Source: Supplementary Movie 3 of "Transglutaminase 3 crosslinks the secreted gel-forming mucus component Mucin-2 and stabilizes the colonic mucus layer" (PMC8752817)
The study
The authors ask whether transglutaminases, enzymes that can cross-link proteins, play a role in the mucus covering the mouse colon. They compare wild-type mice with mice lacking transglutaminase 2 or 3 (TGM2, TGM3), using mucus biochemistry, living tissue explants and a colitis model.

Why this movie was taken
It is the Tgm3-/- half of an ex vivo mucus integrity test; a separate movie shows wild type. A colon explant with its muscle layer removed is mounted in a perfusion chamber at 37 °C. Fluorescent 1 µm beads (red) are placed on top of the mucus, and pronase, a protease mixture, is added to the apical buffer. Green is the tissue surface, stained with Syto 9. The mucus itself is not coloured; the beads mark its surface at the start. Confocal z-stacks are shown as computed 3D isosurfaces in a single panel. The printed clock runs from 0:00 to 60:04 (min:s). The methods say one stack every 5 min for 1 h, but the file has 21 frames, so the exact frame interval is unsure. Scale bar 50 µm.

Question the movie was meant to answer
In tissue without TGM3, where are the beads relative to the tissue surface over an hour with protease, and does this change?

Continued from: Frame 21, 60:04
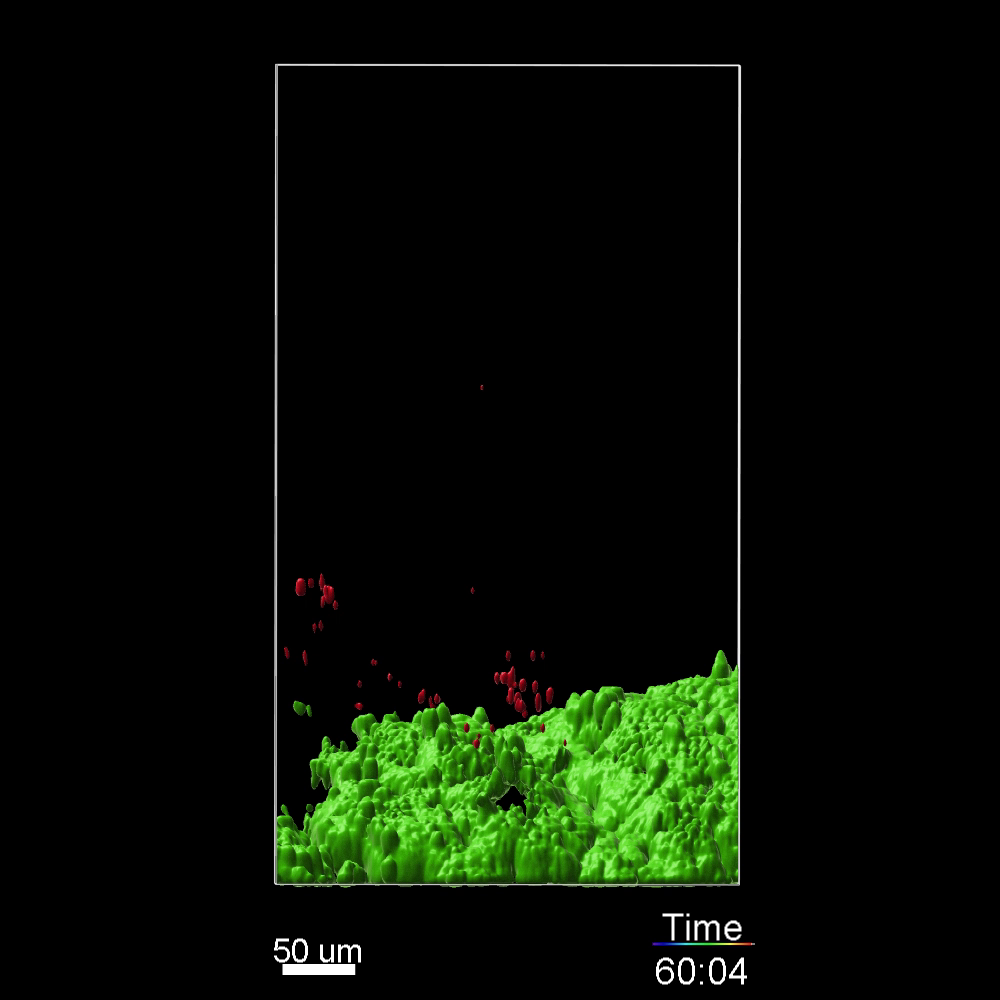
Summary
Goblet cells build colon mucus from MUC2, whose network keeps bacteria-sized particles off the epithelium. In this Tgm3-/- explant, the unstained gel initially holds 1 µm beads about 90–175 µm above the tissue. For the first 18 minutes in pronase the beads sink, but the tissue sinks as far or further, so the gap is kept or widens over most of the field. The barrier holds while the explant probably settles.

From about 18 to 27 minutes the gap begins to close, partly because a tissue shoulder rises on the thicker side. By 36 minutes the beads have clearly descended toward a nearly level epithelial edge, mostly as a sheet. This suggests that the gel is compacting or eroding as protease cuts exposed MUC2, although cleavage itself is not seen. By 42 minutes the sheet fragments and slides sideways, leaving about 10 µm or less over the tissue where mucus was thinnest. Beads convincingly reach the tissue at 45 minutes. By 51 minutes about nine tenths of the bead signal has gone, and the beads present at 60 minutes form no stable layer.

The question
The beads start well above the tissue and lose that separation within the hour. The gap is largely kept or widened from 0:00 to 18:01, clearly reduced at 36:02, and nearly closed locally at 42:03. Beads first reach the surface convincingly at 45 minutes. At 60:04 a few lie on or near the epithelium and others float above it.

The movie answers the descriptive question clearly, although the tilted view, moving tissue and beads leaving the volume make exact distances uncertain. The paper's wild-type movie gives the contrast: its gap widens early, to about 130 µm, then stays near 115–135 µm over most of the tissue beyond an hour in pronase, with little loss of beads. The failure therefore goes with loss of TGM3 in this pair. One explant per genotype, with different starting layers, cannot prove the cause; replicates and protease-free Tgm3-/- tissue are still needed.

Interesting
First, the mucus resists for about 20–30 minutes, then fails at an increasing rate. Cuts may accumulate until the network loses connectivity, although slow pronase penetration could also cause the delay. I am moderately confident of the delay, but not of its cause. Varying the pronase dose, tracking labelled pronase and measuring MUC2 fragments over time would separate these.

Second, the beads descend as a sheet, then slide sideways and leave as patches rather than all settling; bead signal is steady to 36 minutes and about half gone by 42. The gel may lose cohesion or its epithelial attachment before it fully dissolves. I am fairly confident of the pattern, less of the mechanism. Labelling the mucus with a lectin and comparing flow with no flow would test it.

Third, Syto 9-stained bodies appear and vanish near the epithelium. This could mean shedding, but one lies in the gap at 0:00, and wild-type mucus holds similar bodies while its barrier stays intact. They are therefore not a sign of failure in themselves. Since Syto 9 stains nucleic acid, bacterial or luminal debris is also possible. The late gap in the tissue surface is weak evidence of damage, because larger ones came and went earlier. My confidence is low; membrane, viability and bacterial probes, with raw z-stacks, would help.

